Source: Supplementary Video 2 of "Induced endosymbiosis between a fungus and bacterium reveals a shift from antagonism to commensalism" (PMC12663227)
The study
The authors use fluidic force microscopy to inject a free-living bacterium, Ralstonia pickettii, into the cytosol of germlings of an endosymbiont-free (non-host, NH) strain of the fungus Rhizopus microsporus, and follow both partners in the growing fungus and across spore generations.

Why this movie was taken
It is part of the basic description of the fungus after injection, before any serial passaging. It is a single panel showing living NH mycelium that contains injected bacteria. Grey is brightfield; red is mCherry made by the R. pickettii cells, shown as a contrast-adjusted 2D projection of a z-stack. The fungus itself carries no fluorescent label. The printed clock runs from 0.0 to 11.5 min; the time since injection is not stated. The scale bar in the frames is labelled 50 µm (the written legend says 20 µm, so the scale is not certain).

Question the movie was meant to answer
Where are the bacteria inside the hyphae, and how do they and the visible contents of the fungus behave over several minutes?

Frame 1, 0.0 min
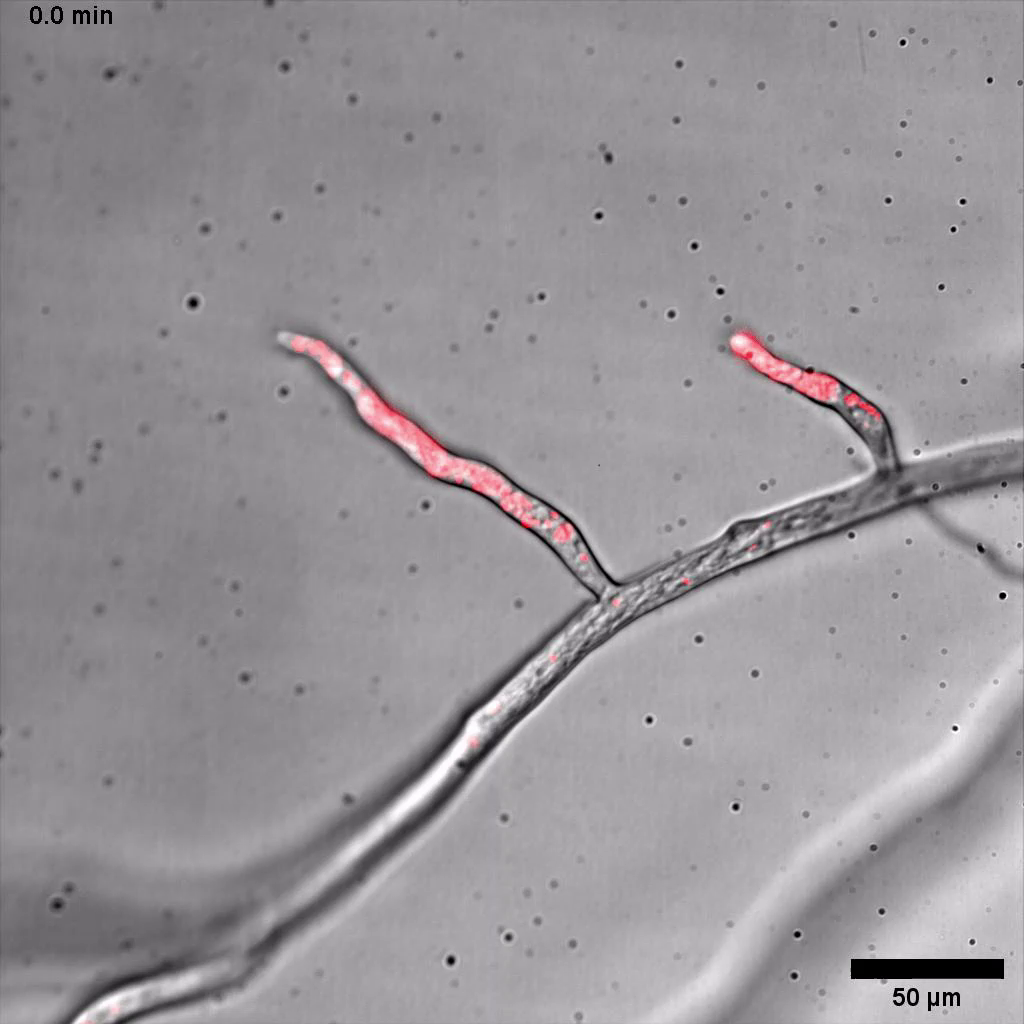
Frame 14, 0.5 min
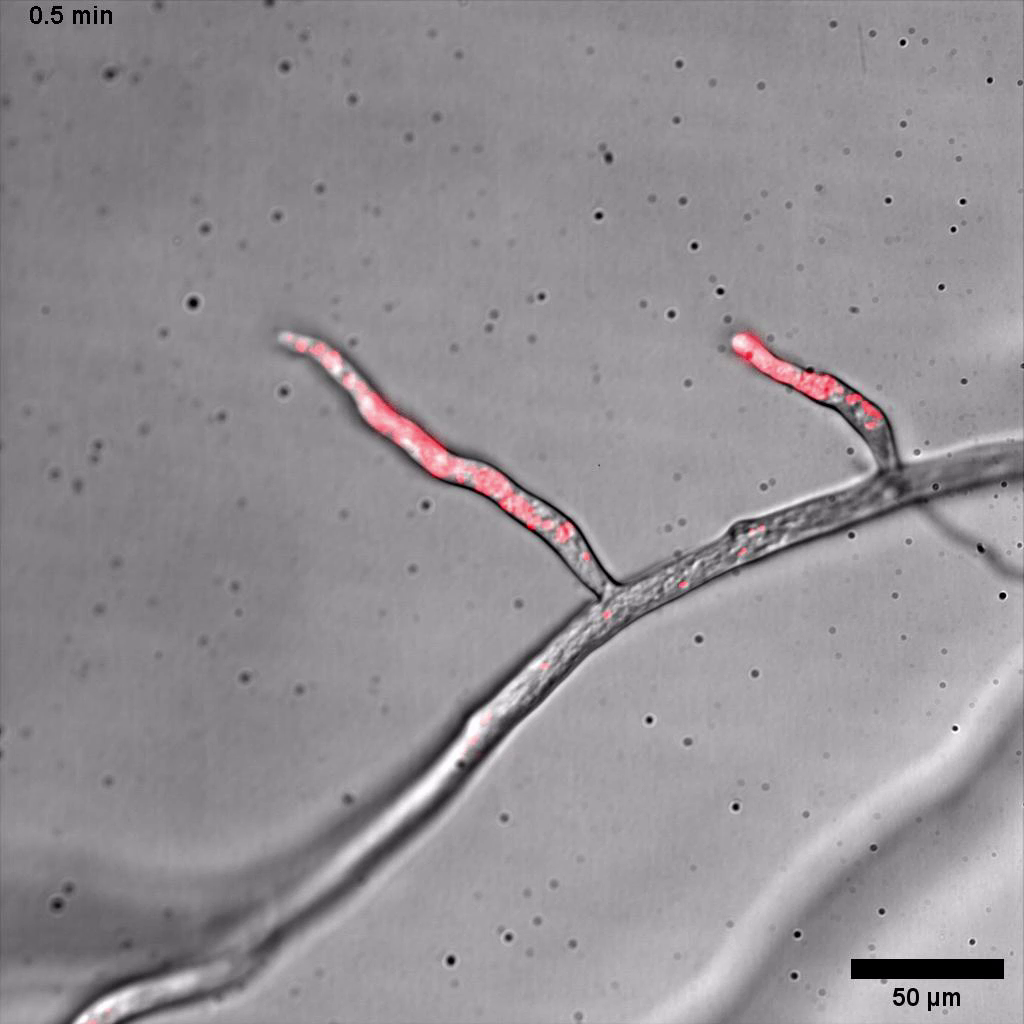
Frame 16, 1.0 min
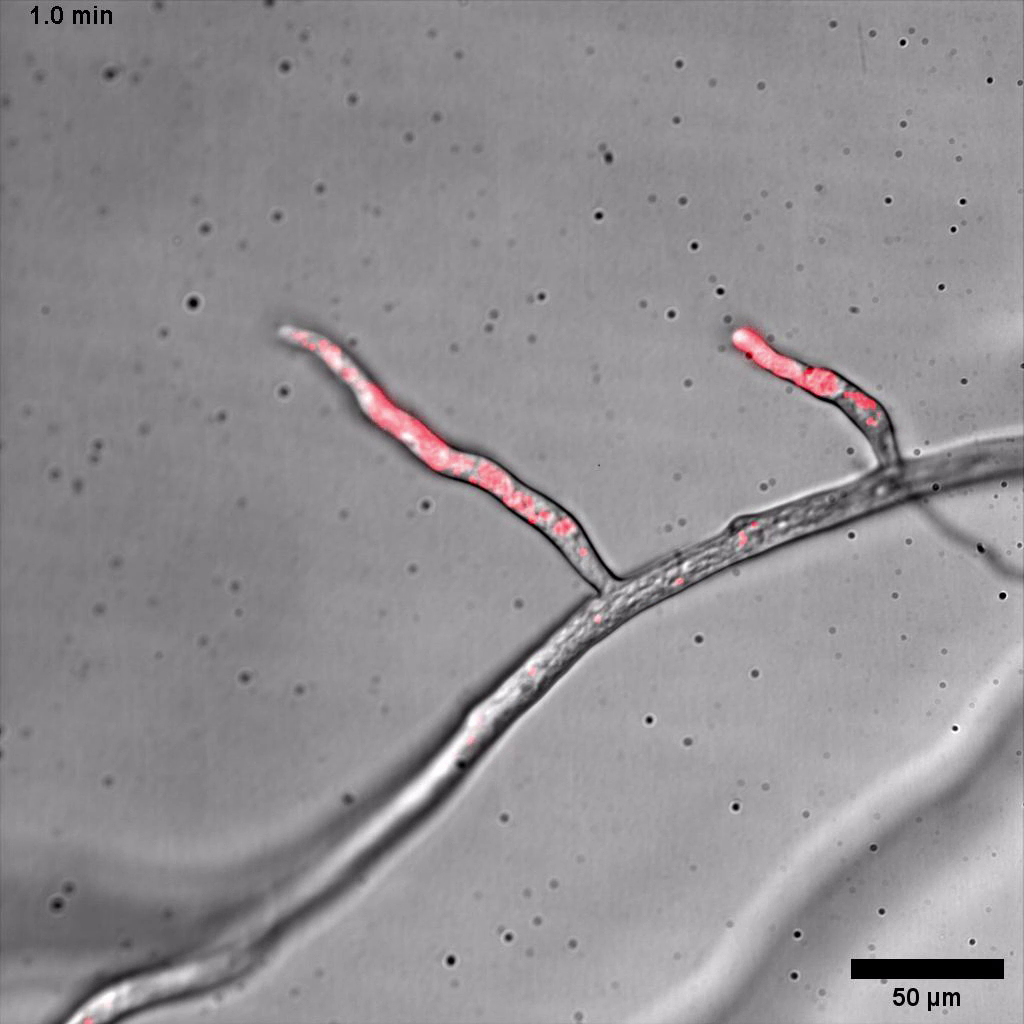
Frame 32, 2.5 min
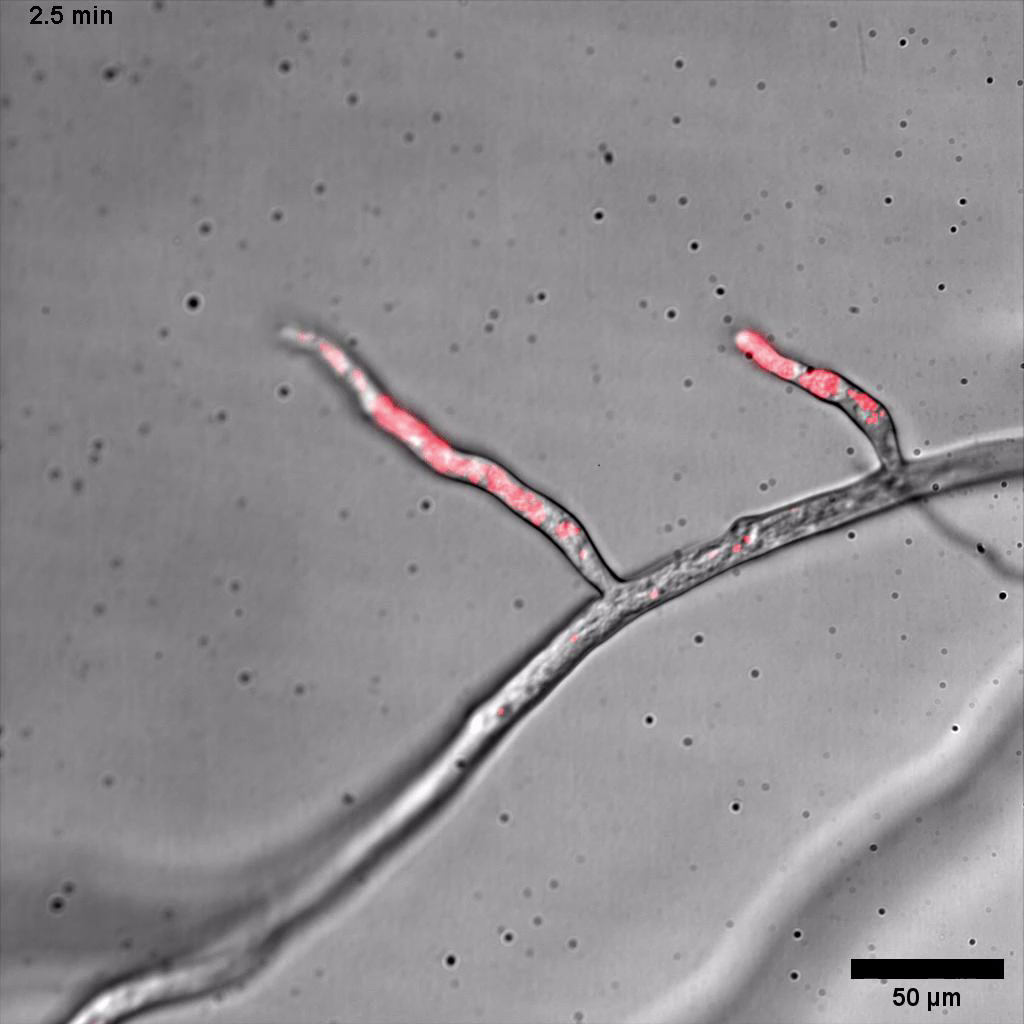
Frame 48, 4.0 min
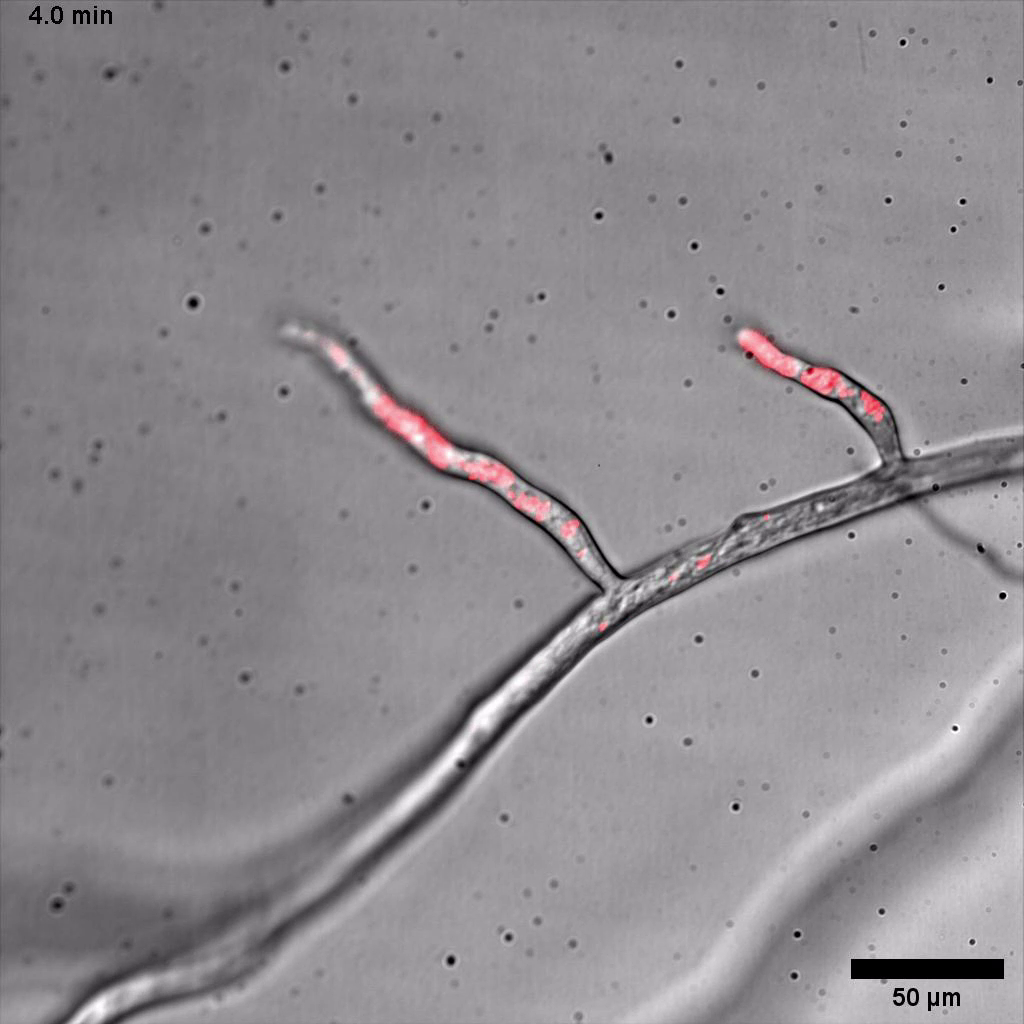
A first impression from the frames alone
Dense bacteria stay in two side branches while the host's stream passes their necks. Seen: mCherry nearly fills both branches, the necks stay almost empty, and sparse parent bacteria pass the longer branch without any being seen to turn in or come out. Neither tip visibly lengthens. Established: flow in a hypha needs a sink, such as a growing tip or a leak, and dense E. coli implanted in this fungus provoked cross-walls. Inference: a branch that has stopped growing draws no flow, so it could act as a dead-end incubator where bacteria accumulate by division without being flushed. A physical barrier is therefore not required. A septum or a plug of crowded cells would look similar. If the dead-end idea holds, the branching pattern of the host would decide where an unadapted bacterium reaches high density.

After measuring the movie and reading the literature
Bacteria-packed fungal side branches sit outside the flow
In one fungal thread the contents and a few bacteria stream along at about 8 micrometres a minute, while two side branches packed with bacteria barely move, do not visibly lengthen and show no bacterium crossing their mouths in 11.5 minutes; why they are still was not tested.

What cannot be settled comes first: nothing in this movie tests why the branches are still. There is no wall stain, flow tracer, empty branch of similar age or record of filling, so 'dead-end incubator' is inference from two branches on one hypha.

A hypha is a pressurised tube whose contents flow towards wherever volume is used, usually a growing tip. Here a parent hypha carries two side branches packed with Ralstonia pickettii. Its granular contents move one way in 5 of 5 segments at 7-9 µm/min by the printed bar, and 7 of 7 tracked bacteria move with it, median 8.1 µm/min. In both branches and both necks the same kind of measurement gives at most about 0.3 µm/min. It would have seen flow: drifts added artificially to the neck images were recovered in both necks. The short neck holds no red object at any of 24 time points, and the long neck only one, which stays at its distal edge. Neither tip lengthens in projection.

Some results limit the reading. Only the longer branch has visible bacteria passing it. The packed mass is not frozen; clumps rearrange and some creep towards the neck. Displayed red falls in both branches, and focus, bleaching and loss cannot be fully separated. The parent runs slightly faster below the long mouth, at equal width, which is unexplained but gives no sign of diversion into the branch.

The two necks look different. At the long mouth granular texture reaches the stream and no cross-line is resolved, unlike the sharp septum in Video 1. The short neck contains a smooth oval body and dark shoulders, so a plug or septum is quite possible. Jamming by the bacteria would also fit either.

The paper uses this very field. Supplementary Fig. 3f shows the packed branches and a bacterium passing the longer one; the text describes bacteria-rich apical zones, passive transport and occasional septa, and the Discussion suggests pressure-driven redistribution and microcompartments. I did not find the stillness of the branches or the lack of lengthening reported. The caption's 'growing hyphae' is not supported for these two tips over these minutes, though they may have grown earlier, and filled then.

The closest precedent outside the paper is E. coli in the same fungus, whose dense compartments became inactive behind septa. Neighbouring segments with and without flow are known in Phytophthora. No other movie of this paper can test the finding. It is a real but modest new case of a known kind; a wall stain and a photoactivated cytosolic dye would decide whether the necks are open.

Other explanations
1. Septum at the neck: 20% long, 35% short. For: paper says rich areas were occasionally septum-enclosed; E. coli provoked septa; fixed dark shoulders at the short mouth. Against: no resolved cross-line; long mouth looks open.

2. Vacuole-like plug, short neck only: 35%, can coexist with others. For: smooth oval body with rounded end from about 4-5 min. Against: no membrane dye.

3. Jamming by crowded bacteria as main cause: 25%. For: near-complete filling; an open neck leading to a jam would also be still. Against: clumps still rearrange.

4. Bacterial load stopped branch growth, as the reason for stalling: 40%. For: E. coli-filled compartments become inactive. Against: no empty branch for comparison, n = 2.

5. Imaging stress or temporary pause: 20%. Parent still streams, so the hypha is not generally stopped.

6. Artefact of display, focus or registration for the main speed contrast: under 5%. Brightfield shows it and added-drift controls recover.

Numbers overlap because causes can coexist.

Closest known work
PMC12663227 (source, opened): nearest; same field, same zones, flow in the parent, segregation idea. Left as new: a measured flow contrast and no tip lengthening in 2 branches.
PMC11560845 (opened, passages): E. coli in the same fungus stays clumped, disperses slowly with bulk flow, forms hotspots; septa enclose compartments that become inactive or burst. Differs: septa were seen there; none resolved here.
PMC6775453 (opened, passages): in Phytophthora, nuclei flow in one hyphal segment and not in another. Differs: oomycete, nuclei, no bacteria.
PMC2694278, PMC5519613 (listing only, not opened): streaming and compartments in septate fungi.

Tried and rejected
Uncorrected frame comparison: hyphae shift up to 22 px. Red-profile matching for creep: inconsistent lags (-34, +10, -40), not used for speed. Emptying of the long tip: brightfield defocuses there. Septum search by mean and SD images: no line at the long mouth, no decision at the short. Videos 1, 3, 4 as controls: no equivalent branch; Video 1 used only as an example of a visible septum, Video 3 only of a visibly advancing tip at another scale and interval.

